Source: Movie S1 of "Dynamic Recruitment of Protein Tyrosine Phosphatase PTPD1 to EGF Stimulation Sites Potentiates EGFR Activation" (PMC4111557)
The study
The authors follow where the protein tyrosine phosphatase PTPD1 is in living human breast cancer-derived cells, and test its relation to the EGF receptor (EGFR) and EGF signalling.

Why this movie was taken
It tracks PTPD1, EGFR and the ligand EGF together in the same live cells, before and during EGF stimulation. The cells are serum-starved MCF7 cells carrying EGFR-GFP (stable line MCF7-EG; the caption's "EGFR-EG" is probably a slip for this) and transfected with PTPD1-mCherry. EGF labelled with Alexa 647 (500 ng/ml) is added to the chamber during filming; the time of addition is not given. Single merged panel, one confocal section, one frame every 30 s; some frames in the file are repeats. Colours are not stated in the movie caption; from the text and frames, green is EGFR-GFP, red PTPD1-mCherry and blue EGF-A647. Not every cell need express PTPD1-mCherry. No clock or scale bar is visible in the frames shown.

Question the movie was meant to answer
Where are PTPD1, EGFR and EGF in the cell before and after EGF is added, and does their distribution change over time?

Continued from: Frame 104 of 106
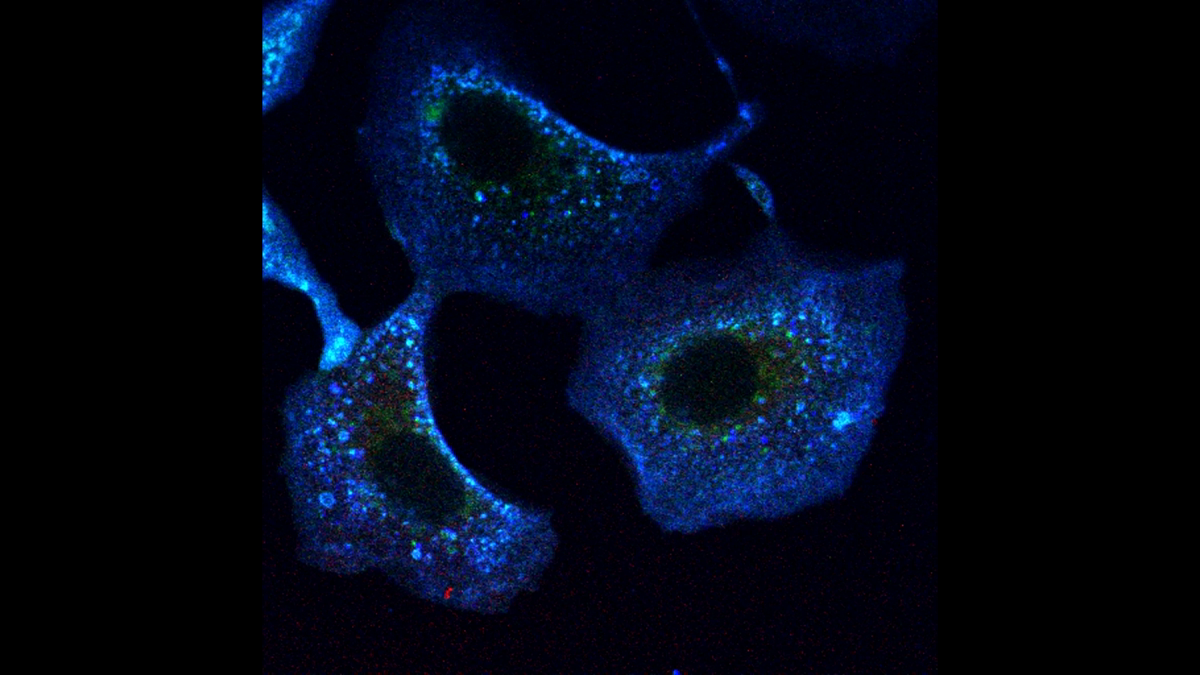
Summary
EGF binding activates EGFR, which drives actin remodelling and receptor uptake; phosphatases such as PTPD1 can tune that signal. The 106 frames hold 32 distinct images, so the recording lasts 15.5 min at 30 s per image, matching the clock in the companion zoom. Until 5.5 min (frame 38), the starved cells ruffled without detectable EGF. EGFR lay on edges, folds and internal membranes, while PTPD1 was mostly cytoplasmic and perinuclear, overlapping EGFR in some ruffles. At 6 min (frame 39), EGF appeared on every main cell. By 8 min (frame 52), the cells were spreading flat lamellae, probably through Rac-driven actin assembly, EGF- and EGFR-positive puncta and rings were present, and PTPD1 had gathered in the right cell's edge fold. That fold condensed into a clump by 9 to 10 min (59–66), and its PTPD1 then faded. By 12 min (frame 80), spreading and EGF labelling had levelled off and rounded probable endosomes and macropinosomes were plentiful. By 15.5 min (frame 104), puncta were more distinct, yet EGF still covered the lamellae and PTPD1 was dimly perinuclear and cytoplasmic.

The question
For EGFR and EGF the answer is clear: EGFR begins on edges and internal membranes (frames 1–38), EGF joins it at the surface (39–52), and both then populate vesicles (52–104), leaving perinuclear EGFR largely EGF-poor. For PTPD1, most stays cytoplasmic and perinuclear, but its distribution does change. It overlaps EGFR in ruffles before EGF (1, 28). After EGF it accumulates briefly with EGF and EGFR on curved structures (42–46) and in edge folds of the right cell (49–63) and left cell (70–76), exceeding the perinuclear cytoplasm in brightness. It fades as those folds condense into EGF- and EGFR-rich compartments, with no visible vesicle enrichment later (80–104). PTPD1 also rises in lamellae as it falls around the nucleus. Because edge enrichment exists before EGF, and folds, cell thickness, focus and mCherry dimming confound it, a strict EGF requirement is not established.

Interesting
1. Edge folds become EGF- and EGFR-positive clumps or rings in the right cell (52–80), the left cell (80–104) and the upper cell without tagged PTPD1 (46–66), suggesting macropinocytosis at high EGF. In both PTPD1 cells, PTPD1 is enriched in the fold and lost within about a minute of condensation. Phosphatase may act on the receptor at the cortex and be released on internalisation. Confidence is moderate, since closure was unresolved. Fluid-phase dextran, volumetric imaging with a cytosolic volume marker, a FERM-mutant PTPD1 and lower EGF doses would test it.

2. A few bodies carry strong EGF but little EGFR signal, in the upper cell without obvious PTPD1-mCherry from frame 42 and in the right cell at 104. The upper cell's appear within about a minute of EGF. If GFP is on the receptor's cytosolic tail, as in many EGFR-GFP constructs, acid quenching is an unlikely cause. Untagged receptor, ligand clusters or fluid-phase EGF could explain them. Confidence is moderate for the mismatch and low for its cause. Receptor antibody staining and unlabelled-EGF competition would discriminate.

3. The cells exchange shifting ruffles for broad, flat lamellae, growing their footprint by about 12% in the left cell and 5% in the right cell within 4 min of EGF (39–66), then stalling; the upper and right cells close much of the gap between them. EGF may redirect actin assembly from folding to spreading. The study's MDA-MB-468 actin movie shows folds multiplying soon after EGF and later giving way to a flatter margin. Confidence is moderate, because the focal plane moved. Volumetric membrane imaging with vehicle, EGFR-kinase-inhibitor and Rac-inhibitor controls would test it; PTPD1 knockdown would show whether endogenous phosphatase contributes.

